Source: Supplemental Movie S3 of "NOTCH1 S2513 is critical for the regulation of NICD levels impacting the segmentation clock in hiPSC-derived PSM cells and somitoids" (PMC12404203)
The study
The authors edit human iPSCs to change one residue of NOTCH1 (serine 2513 to alanine), make presomitic mesoderm (PSM) cells and somitoids (3D models of the forming body axis), and compare them with unmutated controls.

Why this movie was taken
It is the control. The somitoid carries wild-type NOTCH1 with an mCHERRY tag, and HA-HALO-tagged FBXW7. It was chosen because it was clearly elongated, then embedded at about 97 h of differentiation in 10% Matrigel with retinoic acid. Grey is bright-field; colour is the intensity of HES7-ACHILLES, a YFP-type reporter of the clock gene HES7 (no colour key in the frames; yellow is presumably highest). Single view, 10× lens, 245 µm z-stacks every 10 min, from 100 to 126 h of differentiation; no clock is printed. Scale bar 250 µm.

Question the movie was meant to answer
How do the HES7 reporter signal and the shape of a wild-type somitoid behave over time after embedding?

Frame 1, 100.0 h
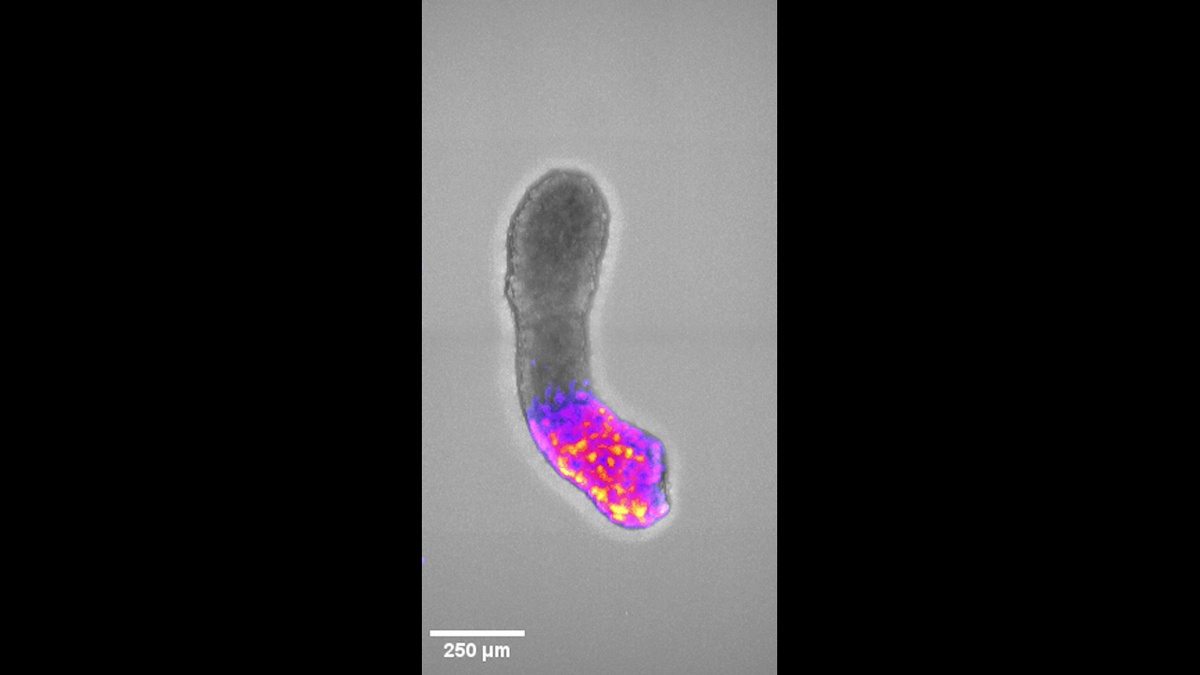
This somitoid models the forming human body axis: a posterior pool of presomitic mesoderm (PSM) feeds cells forward, where they leave the PSM state and can become somites. In PSM cells generally, HES7 protein represses its own gene after a delay, so its level oscillates, about every 5 h in human cells. NOTCH signalling drives HES7 and helps neighbours stay in step. Cleaved NOTCH1 (NICD) must also be cleared, partly through FBXW7, which recognises a phosphorylated degron that includes serine 2513. Here that residue is intact, so the movie sets the baseline for clock and shape against which the mutant is judged. Retinoic acid and Matrigel favour somite differentiation and epithelial organisation.

At 100 h the axis is already polarised. HES7-ACHILLES fills only the bent end, roughly the last third, which marks it as the posterior PSM; the rest is silent and is presumably anterior tissue that has switched the clock off. The reporter fades into scattered weak cells at the boundary, as expected where cells leave the PSM. Within the domain, small bright clusters sit among dimmer cells, so HES7 levels differ locally, perhaps through imperfect synchrony or uneven expression. One frame cannot give the clock's phase. The anterior tissue shows no clear segment boundaries yet.

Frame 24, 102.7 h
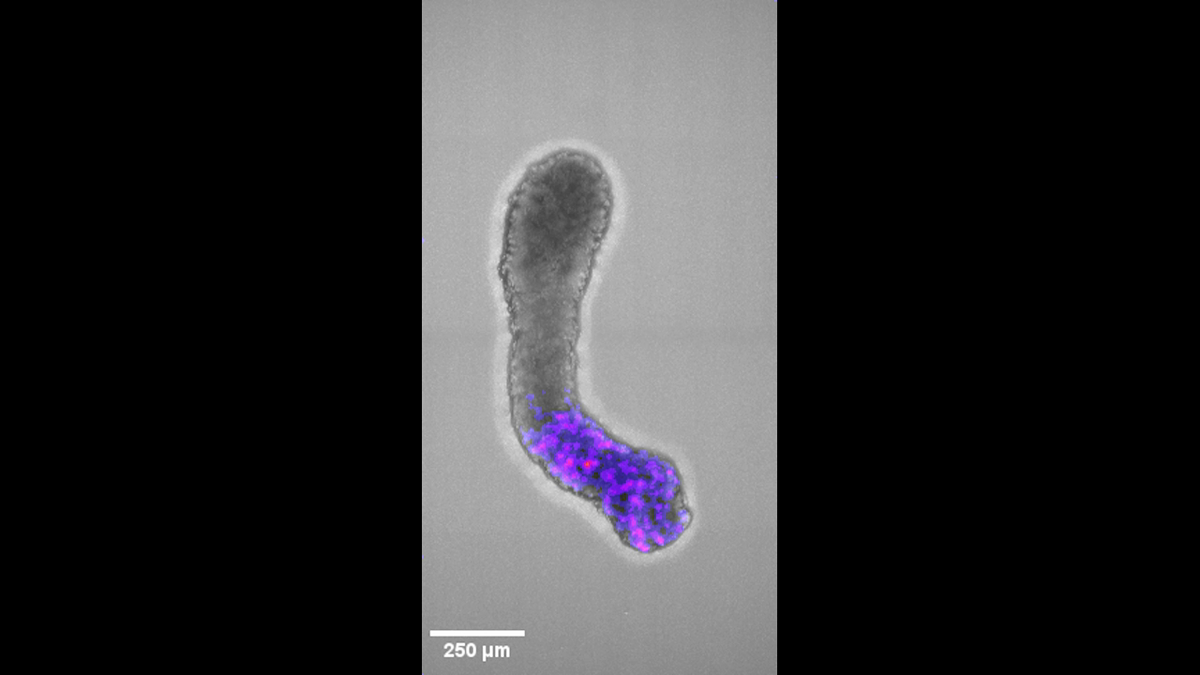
The PSM completes the top of one HES7 pulse and falls into a trough. HES7-ACHILLES was still rising at 100 h, peaks around 100.5-100.9 h, then drops across the whole posterior domain to weak, patchy signal by 102.7 h. A fall this quick needs both shut-off of synthesis, presumably HES7 repressing its own gene, and rapid destruction of the reporter protein. Because nearly all cells decline together, the earlier patchiness looks more like uneven amplitude or small phase offsets than loss of synchrony. The anterior part of the domain stays slightly brighter than the posterior while fading, which hints at an anteriorward phase delay but does not show a clear wave.

The axis meanwhile lengthens by about 15%, to nearly 1.2 mm, and slims in its middle, and the posterior domain narrows behind its tip. The somitoid's projected area also grows by roughly a tenth, so cell rearrangement probably acts together with growth or flattening. Surface cells along the silent anterior tissue bulge more distinctly, but no clear segments have formed.

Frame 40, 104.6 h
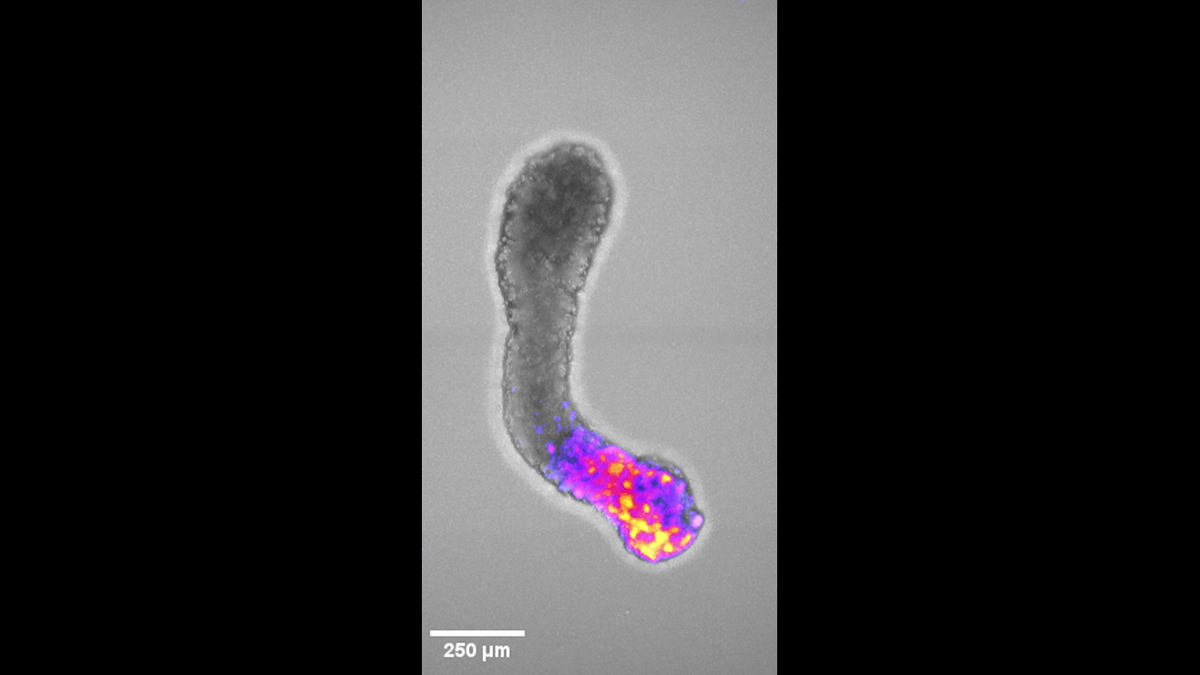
The PSM leaves its trough and fires a new HES7 pulse, the first sign in this movie that the clock repeats. HES7-ACHILLES bottoms out around 103.3 h, recovers slowly until 103.7 h, then climbs steeply. With the last peak near 100.5-100.9 h, this timing fits a roughly 5 h cycle. Presumably HES7 protein has fallen far enough to release its promoter, letting NOTCH and other inputs drive transcription again.

The rise begins near the posterior tip and along one flank, then spreads anteriorly, while the opposite flank and the anterior margin lag. This supports the anteriorward phase delay suggested earlier, though uneven amplitude could contribute.

The domain's anterior edge has retreated toward the tip, leaving only scattered weak cells. Those cells may be leaving the PSM, or the pulse may not have reached them yet. The axis lengthens slightly, and the silent tissue's outline becomes more notched where the bulb meets the stalk, but no somites are resolved.

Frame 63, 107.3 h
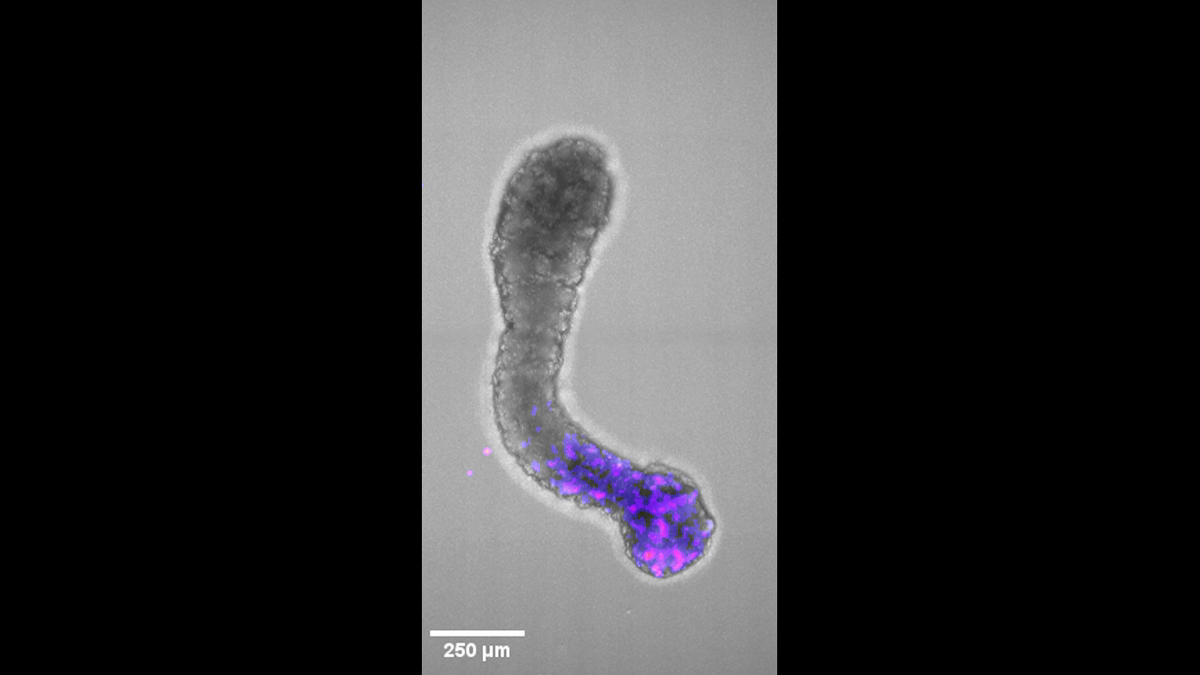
The PSM completes its second recorded HES7 pulse. HES7-ACHILLES peaks around 105.1-105.6 h, then falls across the domain to weak, patchy signal by 107.3 h. Peaks roughly 4.5-5 h apart fit the human clock, and the repeated fast fall fits HES7 self-repression plus rapid protein turnover.

High signal extends a little anteriorly along one flank, but the anterior margin never becomes bright and dims no later than the posterior tip, which retains some of the strongest signal. This weakens the anteriorward delay suggested earlier: the cells seem to pulse nearly together, with lower amplitude anteriorly, perhaps because they are leaving the PSM.

In the silent tissue, a transverse furrow crosses the axis by about 106 h where the swollen anterior mass meets the stalk, with fainter lines and paired notches farther posteriorly, about 100 µm apart. These are probably the first somite boundaries, forming as cells epithelialise well anterior to the HES7 domain. The posterior tip meanwhile rounds into a bulb behind a narrower neck, and the axis lengthens by another 100 µm or so.

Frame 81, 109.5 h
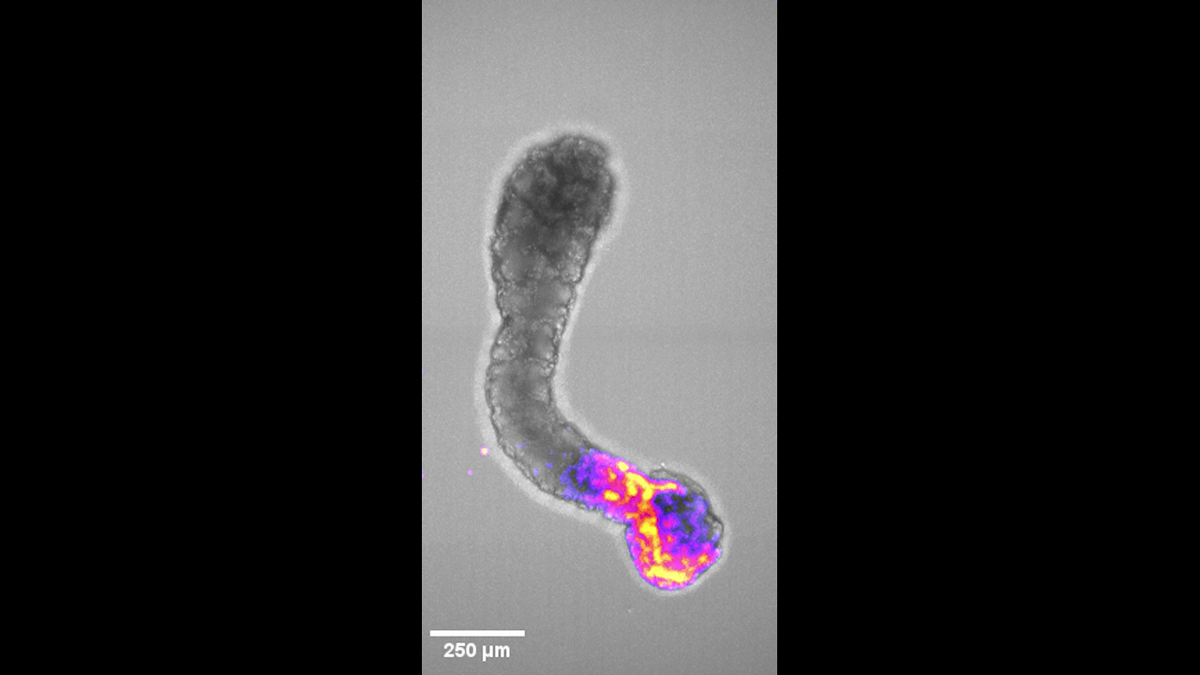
The PSM fires its third recorded HES7 pulse. HES7-ACHILLES stays low until about 107.7 h, first strengthens near the posterior tip at 108.0 h, then climbs steeply through one flank of the bulb and the neck from 108.4 h and reaches its crest around 109.2-109.5 h. The troughs, near 103.3 and 107.4 h, and the peaks, near 105.3 and 109.4 h, are both a little over 4 h apart, so this cycle may be slightly shorter than 5 h. Renewed release from HES7 self-repression is the likely cause.

The tip, flank and neck rise within about 20-40 min of each other, supporting near-synchrony. A pocket on the bulb's opposite side stays dim, although it matched its neighbours in the trough. Its cells may lag, receive weaker NOTCH input or be losing PSM identity.

The domain's anterior edge retreats again, leaving a few weak cells, consistent with PSM exit. Farther anteriorly, a second furrow completes across the stalk by about 108.5 h, and the furrows sharpen around rounded blocks roughly 100 µm long, strengthening the case for somites. The posterior tip advances slightly.

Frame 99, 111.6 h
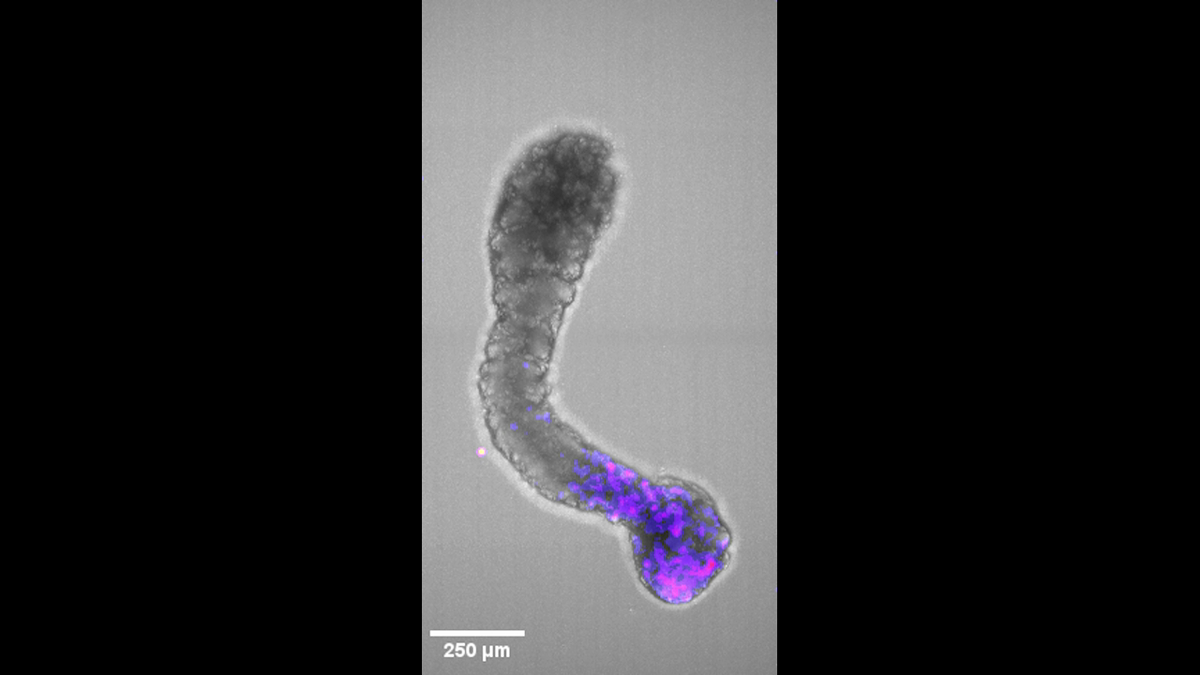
The PSM ends its third recorded HES7 pulse. HES7-ACHILLES holds its crest until about 109.8 h, falls fastest between 110.2 and 110.9 h, then declines more slowly to weak, patchy signal. The last three peaks are about 4.6 and 4.1 h apart, so the clock shows no slowing, although each whole-domain peak has been lower than the one before. The neck and the brightest flank dim together, and the flank ends among the lowest areas while the posterior tip keeps the most signal. This fits near-synchronous self-repression and protein turnover, with stronger residual expression at the tip.

The dim pocket gains only modest signal and never has a strong delayed pulse. That favours low amplitude over a simple lag, and a shrinking share of responsive cells may help explain the lower total output.

Posterior to the earlier furrows, the next stretch of silent tissue bulges on both sides into a block about 100 µm long. This is probably another somite forming in anterior-to-posterior order. Meanwhile the posterior tip advances roughly 35 µm, so elongation continues alongside segmentation.

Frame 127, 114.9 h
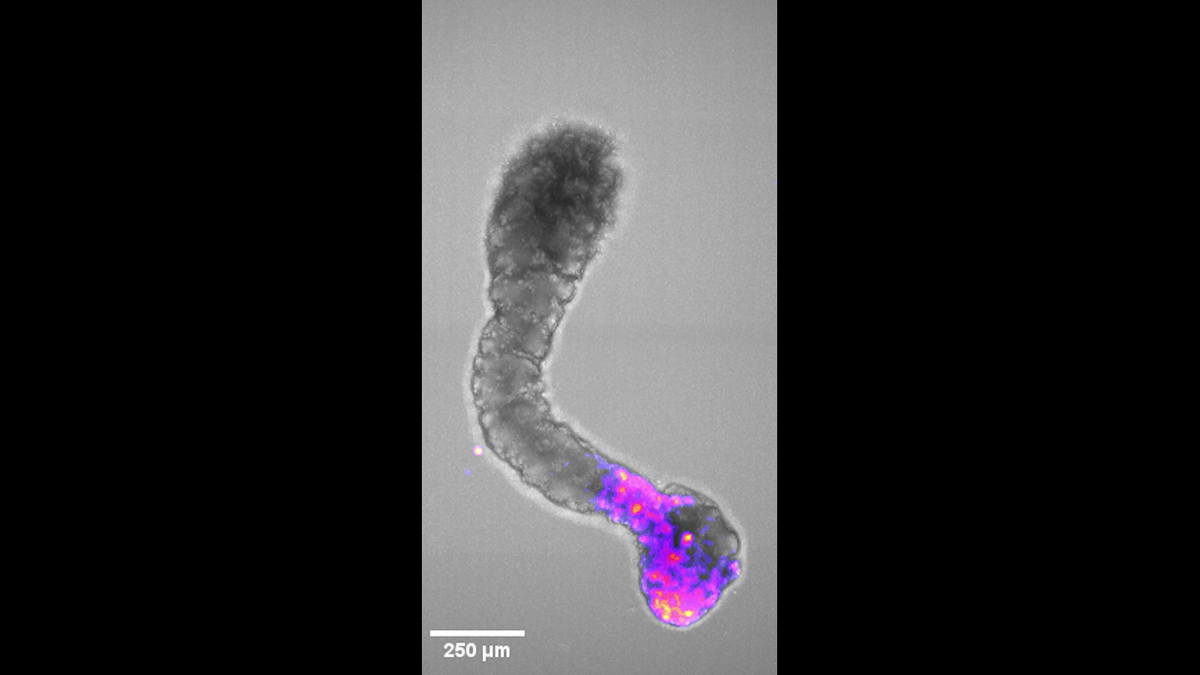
The PSM fires its fourth recorded HES7 pulse and is already shutting it down. HES7-ACHILLES stays low until about 112.2 h, climbs steeply by 113.2 h, peaks around 113.8-114.3 h and is falling by 114.9 h. Peaks remain roughly 4.4 h apart, so the wild-type clock holds its pace. The bulb's bright flank strengthens early and fades first, while the anterior neck peaks about 114.0-114.3 h and the tip stays high longest. Small regional phase offsets therefore exist, but not a simple tip-to-anterior wave.

The dim pocket becomes nearly silent even at the peak, with one bright cell persisting at its edge. Its cells are probably losing PSM identity or NOTCH-driven expression, rather than lagging.

The domain's anterior edge retreats by nearly a somite length and sharpens, as expected if cells leave the PSM as a cohort. Anteriorly, a transverse furrow now clearly separates neighbouring blocks about 100 µm long, and the next boundary arcs across the tissue at the axis bend from about 113 h, strengthening the case for somites. At the anterior pole the outline begins to lose its smoothness and bristle finely, perhaps as cells loosen into the Matrigel. The tip advances roughly 60 µm as the bulb lengthens.

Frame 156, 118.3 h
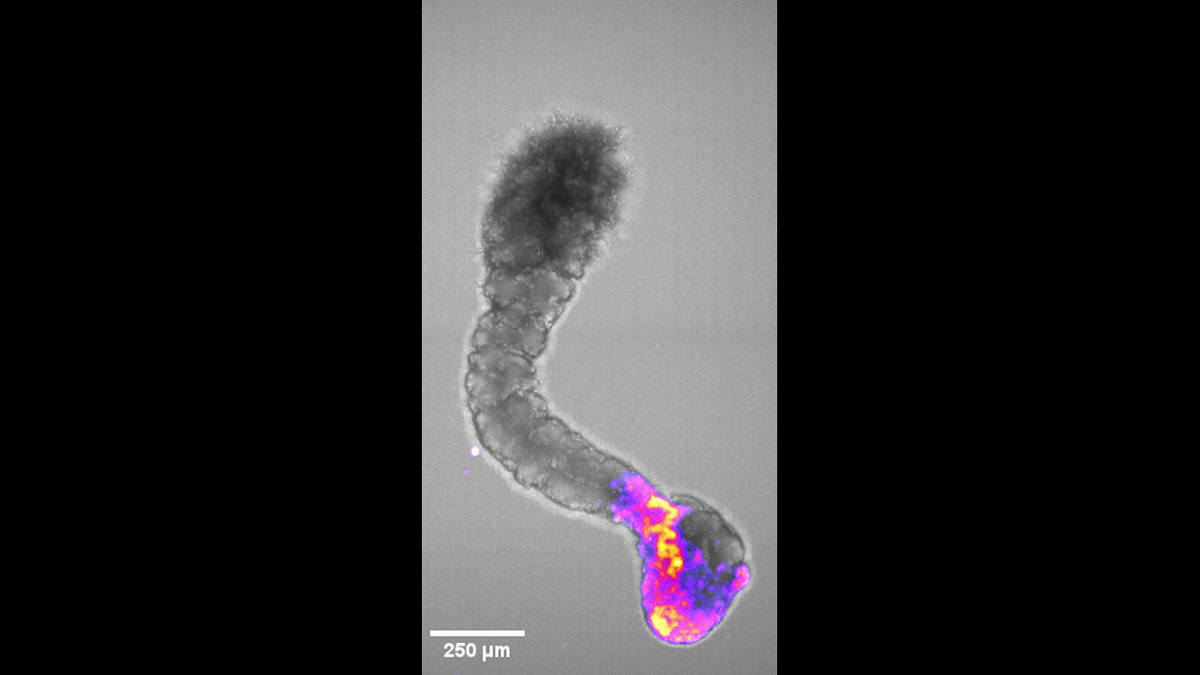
The PSM clears its fourth HES7 pulse and fires a fifth, so the wild-type clock is still cycling after 18 h. HES7-ACHILLES falls to a trough around 116.1-116.5 h, climbs steeply from 117.1 h and is close to its crest at 118.3 h. The peak therefore comes a little over 4 h after the last, with no sign of the pace changing.

Cells from the neck into the bulb, along the border of the silent pocket, fall lowest but rebound hardest, while the tip again keeps the most trough signal. Deeper repression followed by stronger release would explain this, though NOTCH signalling may also be higher there. A small cluster across the pocket rises at the same time, so its phase matches the main domain despite weak signal between them.

The pocket stays nearly silent inside a smooth outline, supporting loss of PSM identity. The anterior edge shifts slightly posteriorly as the tip advances. On the inner side of the axis bend, a new notch appears from about 117 h behind a rounding block, probably the next somite boundary beginning on one side. The anterior mass meanwhile darkens and widens, and fine projections radiate from its pole into the Matrigel. Its cells may be turning mesenchymal and migrating out, though shedding of dying cells could look similar.

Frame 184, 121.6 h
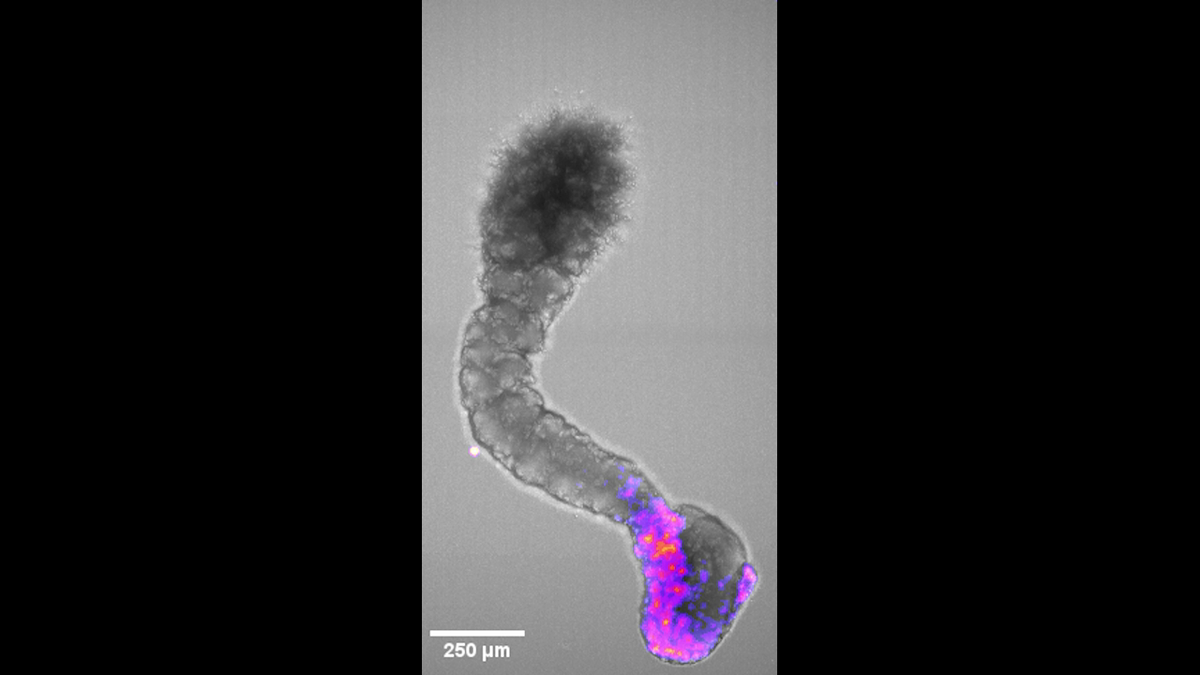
The PSM completes its fifth HES7 pulse and starts a sixth. HES7-ACHILLES peaks around 118.3 h, bottoms out near 120.0-120.6 h, and is rising again by 121.0 h. Peak and trough spacing is still a little over 4 h, so the wild-type clock shows no slowing after 21 h. The fifth whole-domain peak is about a third lower than the first, however. The tip's crest has fallen while the neck pulses as strongly as before, so output seems to wane mainly in the posterior bulb rather than everywhere, as bleaching alone would cause.

The bulb's flank fades first, while the neck and tip hold signal until about 119.4 h. The neck then rebounds first, as a compact group of cells at 121.0 h, and the flank follows by 121.6 h. This local phase lead runs from neck toward bulb, further evidence against a fixed tip-to-anterior wave. The small cluster across the pocket still falls and rises with the main domain.

The pocket stays nearly silent while the rest reactivates, supporting loss of clock activity there. Dense signal withdraws posteriorly, though the unfinished pulse may exaggerate this, and the tip advances about 50 µm. The notch at the inner bend deepens, and anterior blocks round up side by side. The anterior mass extends a denser fringe into the Matrigel.

